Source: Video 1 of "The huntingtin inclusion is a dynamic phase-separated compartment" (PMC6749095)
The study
The authors express exon 1 of human huntingtin with an expanded tract of 72 glutamines, fused to GFP (mHtt(72Q)-GFP), in living Saccharomyces cerevisiae, and use light microscopy to study the inclusion bodies it forms and what happens to the protein in them.

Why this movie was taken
It is part of the basic description of inclusion bodies in live, unstressed cells. The strain background is BY4741, with mHtt(72Q)-GFP made constitutively from a low-copy plasmid; cells were in mid-log growth on an agar pad. Green is mHtt(72Q)-GFP, both diffuse and aggregated; there is no second marker. One panel shows a single optical plane (spinning-disk confocal, 100x objective), so anything above or below that plane is not seen. About 1 min was filmed at 32 frames per second, for playback about 5 times faster. No clock or scale bar is visible in the frames supplied. Whether this file was denoised is not stated.

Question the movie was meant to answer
Where is the mHtt(72Q)-GFP inclusion body in the cell, and how does it behave over about a minute?

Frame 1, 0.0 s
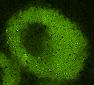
This budding yeast cell makes human huntingtin exon 1 with 72 glutamines, fused to GFP, continuously from a low-copy plasmid. In other work, expanded polyglutamine tracts self-associate, and yeast chaperones and prion-like proteins influence whether the protein stays soluble or collects into an inclusion body. Yeast has no huntingtin of its own, so the cell serves as a living test vessel for aggregation. The movie asks where an inclusion sits and whether it is tethered, for example to an organelle, or free to move through crowded cytoplasm.

At this moment most of the mHtt(72Q)-GFP in this plane appears dispersed, filling the cytoplasm out to the cell edge. It is largely excluded from one big rounded compartment, almost certainly the vacuole, whose membrane would keep out a cytosolic protein. A dimmer zone beside it could be the nucleus or the vacuole's sloping edge; without a second marker I cannot tell.

No convincing inclusion body is in focus. A small brighter patch in the cytoplasm bordering the vacuole might be a small aggregate, but single-frame noise makes similar specks. An inclusion could therefore lie above or below this plane, and diffuse signal alone cannot distinguish monomers from small oligomers.

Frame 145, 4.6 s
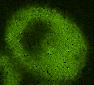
The vacuole changes shape over these few seconds, while mHtt(72Q)-GFP stays mostly dispersed in the cytoplasm. The compartment begins broadly rounded and becomes a longer, slanted oval by 3.9 s (its width falls from about 0.73 to 0.60 of its length), with its area in this plane nearly unchanged, as expected of a flexible organelle turning or being indented. The dimmer zone beside it, facing the larger mass of cytoplasm, keeps the same signal until about 4 s, then brightens by roughly a quarter by 4.6 s. mHtt(72Q)-GFP has probably not crossed a membrane. More likely, cytoplasm has moved into or just outside the focal plane there; a nucleus shifting out of plane, an out-of-focus aggregate or slight focus drift could give the same change.

The brighter patch noted earlier beside the vacuole gains support as a small aggregate: it is still there at 0.8 s, having moved outward toward the cell edge, but it is gone by 1.5 s. It may have left the plane; dissolving that quickly seems less likely. Later faint patches around the vacuole cannot be linked to it, so no inclusion can yet be followed or called tethered.

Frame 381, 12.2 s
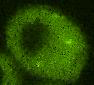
A small mHtt(72Q)-GFP aggregate is wandering through the larger mass of cytoplasm between the vacuole and the cell edge. At 12.2 s it is a compact patch, brighter than the dispersed protein, but it has not just arrived: it can be followed near the same place, on and off, from about 11.0 s, shifting by most of an inclusion-like diameter (about a tenth of the cell's width) while it brightens and fades. Recurrence in successive images argues against noise, and the back-and-forth path suits a small body diffusing in and out of the plane. Its distance from the vacuole gives no sign of attachment there.

From 11.6 s a second, softer haze lies on another side of the vacuole, in the narrower strip of cytoplasm. It could be another aggregate or a larger body just outside the plane.

The dimmer zone beside the vacuole becomes as bright as the rest of the cytoplasm from about 5 to 8 s, with a faint patch held against the vacuole's flank, then dims again. Cytoplasm shifting into the plane, or a small aggregate lingering there, would explain this. The vacuole itself only broadens slightly by 12.2 s, so the earlier brightening is best read as a reversible rearrangement beside a flexible organelle.

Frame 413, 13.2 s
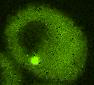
An already formed mHtt(72Q)-GFP inclusion body has moved into the focal plane, in the cytoplasm between the vacuole and the cell edge. Only a faint smear, present since about 11.6 s, lies there at 12.4 s, but by 12.5 to 12.6 s a compact body, far brighter than the diffuse protein and about a tenth of the cell's width, sits beside the vacuole. Assembly in under 0.2 s is implausible, a haze came before the body, and the surrounding diffuse pool does not visibly drain, so arrival from above or below is the better reading.

The inclusion then stays in plane to 13.2 s, making only small shifts without a steady course. That could reflect thermal jostling in a crowded, narrow strip of cytoplasm, or a loose tether to the vacuole; 0.6 s of closeness cannot separate them.

The small patch across the cell is a separate aggregate, because both bodies are in view together until about 12.8 s. The patch moves more than a diameter between 12.5 and 12.8 s, while the inclusion shifts only slightly. In other work, cells with an mHtt inclusion also hold smaller aggregative particles that move by Brownian motion (PMC8368079), and this patch fits that description.

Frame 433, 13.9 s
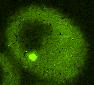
The mHtt(72Q)-GFP inclusion body stays mobile within the strip of cytoplasm beside the vacuole. It barely moves until about 13.5 s, then shifts toward the vacuole by roughly half its own diameter by 13.9 s, while the cell outline stays nearly still, so the body itself has moved. A few steps in one direction are still within what a random walk can produce, so they give no evidence of motor transport.

The nearby vacuole margin also draws back as the inclusion approaches, but by less than half as far, so the gap narrows by about a quarter. A loose tether would allow this, but so would cytoplasm displaced by the changing vacuole, or chance; the inclusion's glow also blurs this boundary.

The inclusion remains compact, rounded and similarly bright, so it is probably staying close to the focal plane as one cohesive body. It neither visibly fragments nor merges, and the diffuse pool persists around it, showing that aggregated and dispersed protein coexist.

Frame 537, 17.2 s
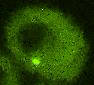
The mHtt(72Q)-GFP inclusion body wanders back and forth through the cytoplasm between the vacuole and the cell edge, as expected of a body jostled at random rather than steadily transported. From 13.9 to 16.1 s it drifts along this strip by about half its diameter, with small shifts toward and away from the vacuole. It then reverses and by 17.2 s has gone back past its starting point by most of a diameter, moving slightly away from the vacuole. The cell edge moves much less.

The inclusion slides along the vacuole's margin, and its gap to the vacuole nearly doubles between 13.9 and 17.2 s. This weakens the case for a short, fixed tether, though a long or sliding link, or confinement by crowded cytoplasm, remains possible.

The inclusion looks smaller and somewhat dimmer at 17.2 s, probably because it is moving partly out of the focal plane. Nothing shows it dissolving or fragmenting, and the diffuse pool persists.

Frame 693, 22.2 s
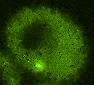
The mHtt(72Q)-GFP inclusion body keeps jostling within the cytoplasm but has worked its way outward, and it now lies close to the cell edge. It barely moves until 18.9 s, then shifts outward by about half its diameter by 22.2 s, with small back-and-forth sideways steps. The net shift is slower than the reversal before 17.2 s, and a random walk slowed by crowding or by the nearby cell cortex would explain it without a motor.

The gap to the vacuole widens further, partly because the vacuole's near margin draws back after 18.1 s. This weakens the case for a short tether to the vacuole, while a tether at the cortex remains untested.

The inclusion's brightness recovers by 18.1 s, dips at 20.6 s, recovers at 21.4 s and softens again at 22.2 s. This reversibility supports small movements in and out of focus rather than dissolving, and the diffuse pool persists throughout.

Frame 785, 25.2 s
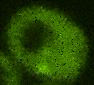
The mHtt(72Q)-GFP inclusion body is moving in depth as well as sideways: it presses out to the cell edge, fades and partly returns within about 1.5 s. It is compact and bright at 22.7 s, then shifts outward by most of its diameter as it weakens to a soft patch at 23.1 to 23.4 s. By 23.9 s it barely exceeds the diffuse protein, then it strengthens again at 24.2 s and is still softer than before at 25.2 s, having moved back inward by about half a diameter. Dissolving and reassembling that fast is implausible, and the diffuse pool shows no matching rise and fall.

The patch never leaves this stretch of cell edge while it fades, which makes it likely that the returning body is the same inclusion. A free body hemmed in by crowding and the cell edge could do this, as could one on a loose tether.

The vacuole's profile does not change clearly as the inclusion fades and broadens only slightly as it returns, so movement of the body in depth fits better than a focus shift of the whole cell.

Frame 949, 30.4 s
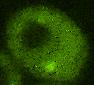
The mHtt(72Q)-GFP inclusion body makes another excursion in depth and comes back into focus as one compact body, still in the cytoplasm near the same stretch of cell edge. It dims by 26.0 s, spreads into a broad, weak haze at 27.8 and 28.7 s, begins to stand out at 29.6 s and is sharp and bright at 30.4 s. The haze probably links these sightings as one body, blurred just outside the plane. It ends over half a diameter along the edge from its 25.2 s position, after the haze's centre shifted inward and then back. This wandering suits a body diffusing within crowded cytoplasm; a loose tether remains possible.

A second, fainter patch lies across the cell, near the cell edge at 29.6 s and beside the vacuole at 30.4 s. While the main inclusion is in view, this could be a smaller, faster-moving aggregate, but two sightings cannot be joined with confidence.

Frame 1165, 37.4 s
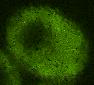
The mHtt(72Q)-GFP inclusion body keeps passing in and out of the focal plane while wandering over a short range near the cell edge. It fades to a weak patch at 31.6 s, returns at 32.8 s more than half a diameter closer to the vacuole, blurs into haze at 33.9 s, then is bright again at 35.1 s, back toward the edge. By 37.4 s only faint patches remain there. These repeated recoveries within a second or so favour movement in depth over dissolving, and the back-and-forth path suits random jostling. Staying beside the same stretch of edge for so long suggests local confinement, by crowding, slow diffusion or a loose link at the cortex.

Smaller aggregates share the cytoplasm with it. One lies about two diameters from the inclusion's haze at 36.2 to 36.6 s, and one lies farther along the edge from 37.1 s to 37.4 s; these explain the stretched signal and the two patches better than a split. Others can be followed for about half a second each near the opposite cell edge, at 33.0 to 33.7, 34.6 to 35.1 and 35.6 to 36.4 s. They are dimmer and change direction freely, like the small diffusing mHtt particles described in other work (PMC8368079).

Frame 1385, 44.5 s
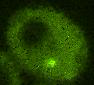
The mHtt(72Q)-GFP inclusion body has probably made its longest excursion out of the focal plane so far, then returned deeper inside the cytoplasm. No compact body can be picked out from 38.6 to 40.9 s. A dim patch appears at 42.1 s, and from 42.5 to 42.9 s two weak patches are present together, about two diameters apart, so at least two aggregates lie near this stretch of edge. The one nearest the edge lingers to about 43.6 s. A stronger haze then gathers close to the edge at 43.9 to 44.2 s, and by 44.5 s it has become a bright, compact inclusion most of a diameter farther inward.

This last sequence, a spreading glow that contracts into a body, is what refocusing of an intact inclusion should look like. The vacuole's profile also shrinks by about a tenth between 43.3 and 44.5 s, so a small focus change may contribute, though not readily to the inward step.

The inclusion's move well inside the edge weakens the idea of a short cortical link; slow diffusion through crowded cytoplasm needs no tether. Which of the earlier patches was the inclusion cannot be settled. The diffuse pool does not dim measurably as the inclusion returns, giving no sign of sudden recruitment.

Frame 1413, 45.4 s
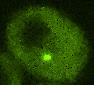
The mHtt(72Q)-GFP inclusion body jostles in place, then moves quickly toward the vacuole, staying compact and close to the focal plane. Until 45.1 s it shifts by less than half its diameter, back and forth. By 45.4 s it has travelled about one diameter inward, in two steps of similar direction, while the cell outline stays nearly still, so the body itself moved.

Random diffusion can produce such a run, perhaps through a less obstructed stretch of cytoplasm. Two steps are too few to exclude a brief motor pull or a push from displaced cytoplasm. The inclusion moves away from the cell edge and narrows its gap to the vacuole, which further weakens a short cortical link but does not show vacuole attachment.

The slight dimming at 45.2 s reverses by 45.4 s, consistent with a small movement in depth. The inclusion shows no fragmentation or growth, and the diffuse pool persists without local depletion.

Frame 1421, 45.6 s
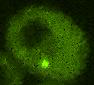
The mHtt(72Q)-GFP inclusion body turns back almost at once, undoing most of its recent run toward the vacuole. It shifts only slightly at first, mainly sideways, then moves about half its diameter or more toward the cell edge by 45.6 s, while the cell outline and the vacuole's near margin change much less. So quick a reversal weakens the earlier idea of a brief motor pull, and shows that the approach did not end in lasting capture at the vacuole.

Random jostling explains both legs. In other work, metabolic activity keeps yeast cytoplasm fluid enough for large particles to move, so this stirring may be more than purely thermal, but this movie cannot separate the two.

The inclusion looks slightly smaller and dimmer midway and then recovers, consistent with a small movement in depth. It stays one compact body among persistent diffuse protein, and its slightly pointed shape at 45.6 s is too close to the noise to indicate deformation.

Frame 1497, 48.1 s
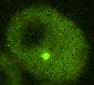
The mHtt(72Q)-GFP inclusion body keeps reversing course, making a second approach toward the vacuole rather than settling near the cell edge. It moves outward and sideways by most of a diameter until 46.4 s, steps back sideways by 46.8 s and stays nearly still until 47.2 s. It then travels just over one diameter inward by 48.1 s, while the cell outline barely shifts. Pauses and turns like these fit random jostling through unevenly crowded cytoplasm; the final run alone does not require a motor.

The inclusion now lies beside the dimmer zone next to the vacuole. If that zone is the nucleus, its envelope could hem the inclusion in, but nothing here identifies it, and arrival is not attachment.

The inclusion dims slightly at 46.4 s and more at 47.0 s, then is bright again by 47.6 s, consistent with brief movement in depth. It remains one compact body amid persistent diffuse protein. A faint patch near the cell edge stays in nearly the same place from 46.0 to 46.6 s while the inclusion moves, so it is probably a second, small aggregate rather than noise.

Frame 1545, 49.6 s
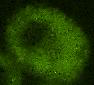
The mHtt(72Q)-GFP inclusion body does not stay beside the vacuole: it slides past, turns outward and leaves the focal plane. It is bright and compact until 48.6 s, having shifted sideways by over half its diameter since 48.3 s. By 48.8 s it has moved about half a diameter back toward the cell edge and dimmed somewhat; it is still compact at 49.0 s, and at 49.1 s only a weak haze remains nearby. The cell outline and vacuole change little as it fades, so movement in depth fits better than a focus shift. Dissolving in about a tenth of a second is implausible, and the diffuse pool does not visibly brighten to match.

This second approach therefore also ends without lasting capture, favouring random wandering over a short, fixed tether to the vacuole.

A second faint patch shows in the larger mass of cytoplasm at 49.1 s and more clearly at 49.5 s. It lies more than three diameters from the inclusion's last position, too far to be a fragment shed within that time, so it is probably another small aggregate. A faint haze persists near the inclusion's own site at 49.6 s, perhaps the inclusion just out of plane, though it barely exceeds the diffuse signal.

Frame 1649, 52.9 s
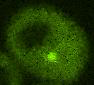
The mHtt(72Q)-GFP inclusion body returns to the focal plane, drops partly out and comes back again, still as one compact body. The haze between the vacuole and the cell edge strengthens at 49.9 to 50.2 s near where the 49.6 s haze lay, which supports reading that haze as this body just out of plane. It fades again by 50.5 s, and a bright inclusion then appears at 50.6 s about one diameter inward, near the vacuole. By 50.9 s it has moved more than half a diameter back outward, so this approach too lasts only a few tenths of a second. It softens by 51.3 s and dims to a weak patch by 52.4 s after a slight outward shift.

By 52.9 s it is bright again, more than one diameter away, inward and sideways. Such reversals suit random wandering, and a further approach to the vacuole alone gives no evidence of a motor or of attachment. The vacuole's profile also flattens slightly over that last half second, so a small focus change may add to the recovery, but it would not easily explain the inclusion's sideways displacement.

The diffuse pool does not measurably drop as the inclusion brightens, so nothing points to recruitment of dispersed protein.

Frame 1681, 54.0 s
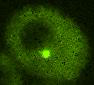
The mHtt(72Q)-GFP inclusion body makes a quick excursion in depth and returns as one compact body, now close against the vacuole's margin. It dims by 53.1 s, stays a soft, broad patch to 53.3 s, then tightens and brightens steadily to 54.0 s. Its signal spreads as it weakens and contracts as it recovers, as expected of an intact body passing out of focus; dissolving and reassembling within a second is implausible.

The inclusion first shifts sideways and slightly outward, then about half its diameter toward the vacuole by 53.3 s. It moves only slightly while refocusing, with small steps one way and back by 54.0 s. These changes of direction favour random jostling over directed transport. The vacuole's profile also broadens slightly at the end, so the narrow gap is not all the inclusion's doing, and contact is not attachment.

Two other faint patches appear while the inclusion is in view, one near the far cell edge from 53.3 to 53.7 s and one beside another part of the vacuole from 53.4 to 53.8 s. Both recur close to the same place in successive images, so they are probably small aggregates rather than noise.

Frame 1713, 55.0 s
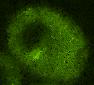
The mHtt(72Q)-GFP inclusion body moves right up to the vacuole's margin, then slips along it while dropping partly out of the focal plane. It barely moves until 54.1 s, steps over half its diameter toward the vacuole by 54.3 s, then moves sideways as it dims. From 54.5 to 54.8 s it is a broad haze that hardly shifts, and by 55.0 s this has moved over half a diameter farther along the margin.

The vacuole, as a barrier the inclusion cannot enter, could deflect a randomly moving body sideways or over its curved surface. A sliding attachment would look similar, but the lateral movement again argues against a fixed one. The vacuole's profile also narrows, so a focus change may contribute to the fading, though not readily to the sideways path.

The elongated patch at 55.0 s probably reflects defocus and motion rather than stretching or splitting. Dispersed protein persists without matching brightening, giving no sign of dissolution.

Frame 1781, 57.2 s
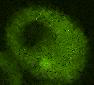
The mHtt(72Q)-GFP inclusion body leaves the vacuole's margin, passes out of the focal plane and probably returns more than one and a half diameters away, toward the cell edge. It fades to a weak haze by 55.3 s, shows faintly at 55.5 s a little farther out, and cannot be told from the diffuse protein at 56.1 s. A dim patch appears at 56.4 s, weakens at 56.8 s and is a clear, still soft body by 57.2 s, at about half the brightness it had when sharp. Much of the displacement happens while it is out of sight, so its identity is inferred; a return by softening haze is expected of a body coming up or down toward focus.

The vacuole's profile broadens as the inclusion fades, so a focus change may contribute then, but it changes little during the recovery. The closeness to the vacuole was therefore brief, which weakens the sliding attachment considered at 55.0 s and favours random wandering with temporary encounters. The dispersed protein shows no matching gain or loss.

A different faint patch recurs on the far side of the vacuole between about 56.3 and 57.0 s, at times together with the inclusion's dim patch. It is probably a smaller aggregate, and it makes the inclusion's identity across the gap less certain.

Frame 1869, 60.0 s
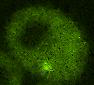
The mHtt(72Q)-GFP inclusion body settles into a slow phase of jostling, staying in the cytoplasm between the vacuole and the cell edge. It shifts outward and sideways by under half its diameter by 57.7 s, then makes only smaller back-and-forth steps until 60.0 s, with little net progress. It brightens to about 58.6 s, softens into a broader patch by 59.5 s and is compact and at least as bright again at 59.9 to 60.0 s, again with no sign of dissolving. The vacuole's profile stays nearly the same over this dip, so movement of the inclusion in depth explains it better than a focus change.

Over the minute, the inclusion approaches and leaves both the vacuole and the cell edge, with pauses and reversals. That favours a cytoplasmic body wandering by constrained diffusion over one fixed to either, though a long or loose link, or brief active pushes, cannot be excluded. In other work, mHtt inclusions in yeast also move without any preferred direction, though mildly faster than simple diffusion predicts (PMC8368079). Dispersed protein coexists with the inclusion throughout; any slow exchange between the two would not be visible here.

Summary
This budding yeast cell holds mHtt(72Q)-GFP in three forms at once: a dispersed pool filling the cytoplasm but largely excluded from the vacuole, one bright, compact inclusion body, and several dimmer, smaller aggregates that come and go elsewhere. By 12.5 s an already formed inclusion enters the focal plane beside the vacuole, preceded by a haze; assembly in under 0.2 s is implausible. It wanders along the vacuole, reverses by 17.2 s, and nears the cell edge by 22.2 s. Until 44.2 s it repeatedly fades and returns, best explained by movement in depth, with some focus change possible. It is sharp and deeper inside at 44.5 s, approaches the vacuole at 45.4, 48.1, 50.6 and 54 to 55 s, and leaves each time. It jostles slowly from 57.7 to 60.0 s. Identity across the gaps is inferred. The inclusion never visibly splits or dissolves. The dispersed signal falls smoothly by about a quarter over the minute, without steps when the inclusion appears; bleaching is the likely cause, so slow recruitment cannot be judged.

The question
The movie answers partly. The inclusion lies in the cytoplasm between the vacuole and the cell edge, shown at 17.2, 44.5 and 60.0 s; it is not seen inside the vacuole. It is mobile over about a minute, changing direction, pausing and leaving the plane, as around 49.1 s. Its departures from both the vacuole and the edge argue against a short, fixed tether to either. While it is in focus, successive steps show no clear persistence of direction, so constrained diffusion fits best, but a long or loose link, or brief active pushes, remains possible. Its rapid fades come without a consistent change in the vacuole's profile, which supports motion of the body in depth. One plane, one cell and no organelle marker leave its depth, its relation to the nucleus and its continuity unresolved.

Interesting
1. The inclusion, whenever clearly seen, stays in one sector of cytoplasm and is not seen across the larger mass beyond the vacuole, although smaller aggregates are. This could mean local crowding, a loose link, slower diffusion of a large body or simply too little time. The restriction in this plane is fairly sure, its cause unknown. Fast 3D tracking with vacuole, nuclear and ER markers, for many minutes, would test it.

2. The inclusion is slower early than late: its typical step in 0.13 s is about 0.17 diameter from 12.5 to 22.9 s, but 0.36 diameter from 44.5 to 49.0 s. Within each of these stretches, fast and slow steps are no more bunched than chance. A tighter or more crowded strip beside the vacuole and cell edge could explain the early slowness, as could a temporary loose link; the difference is fairly sure, its cause unknown. Steps compared with inert particles, and with energy depletion or actin disruption, would help separate these.

3. Smaller aggregates appear apart from the main inclusion, often while it is in view (11.0 to 12.8, 33.0 to 36.4, 42.5, 46.0 and 53.4 s). They recur along short paths in successive images, so most are real, though any single faint patch may be noise. In other work, small mHtt particles diffuse at random and are proposed to join the inclusion by collision (PMC8368079); no merger was seen here. Brighter, multi-plane imaging with a non-aggregating short-polyglutamine control would test this.

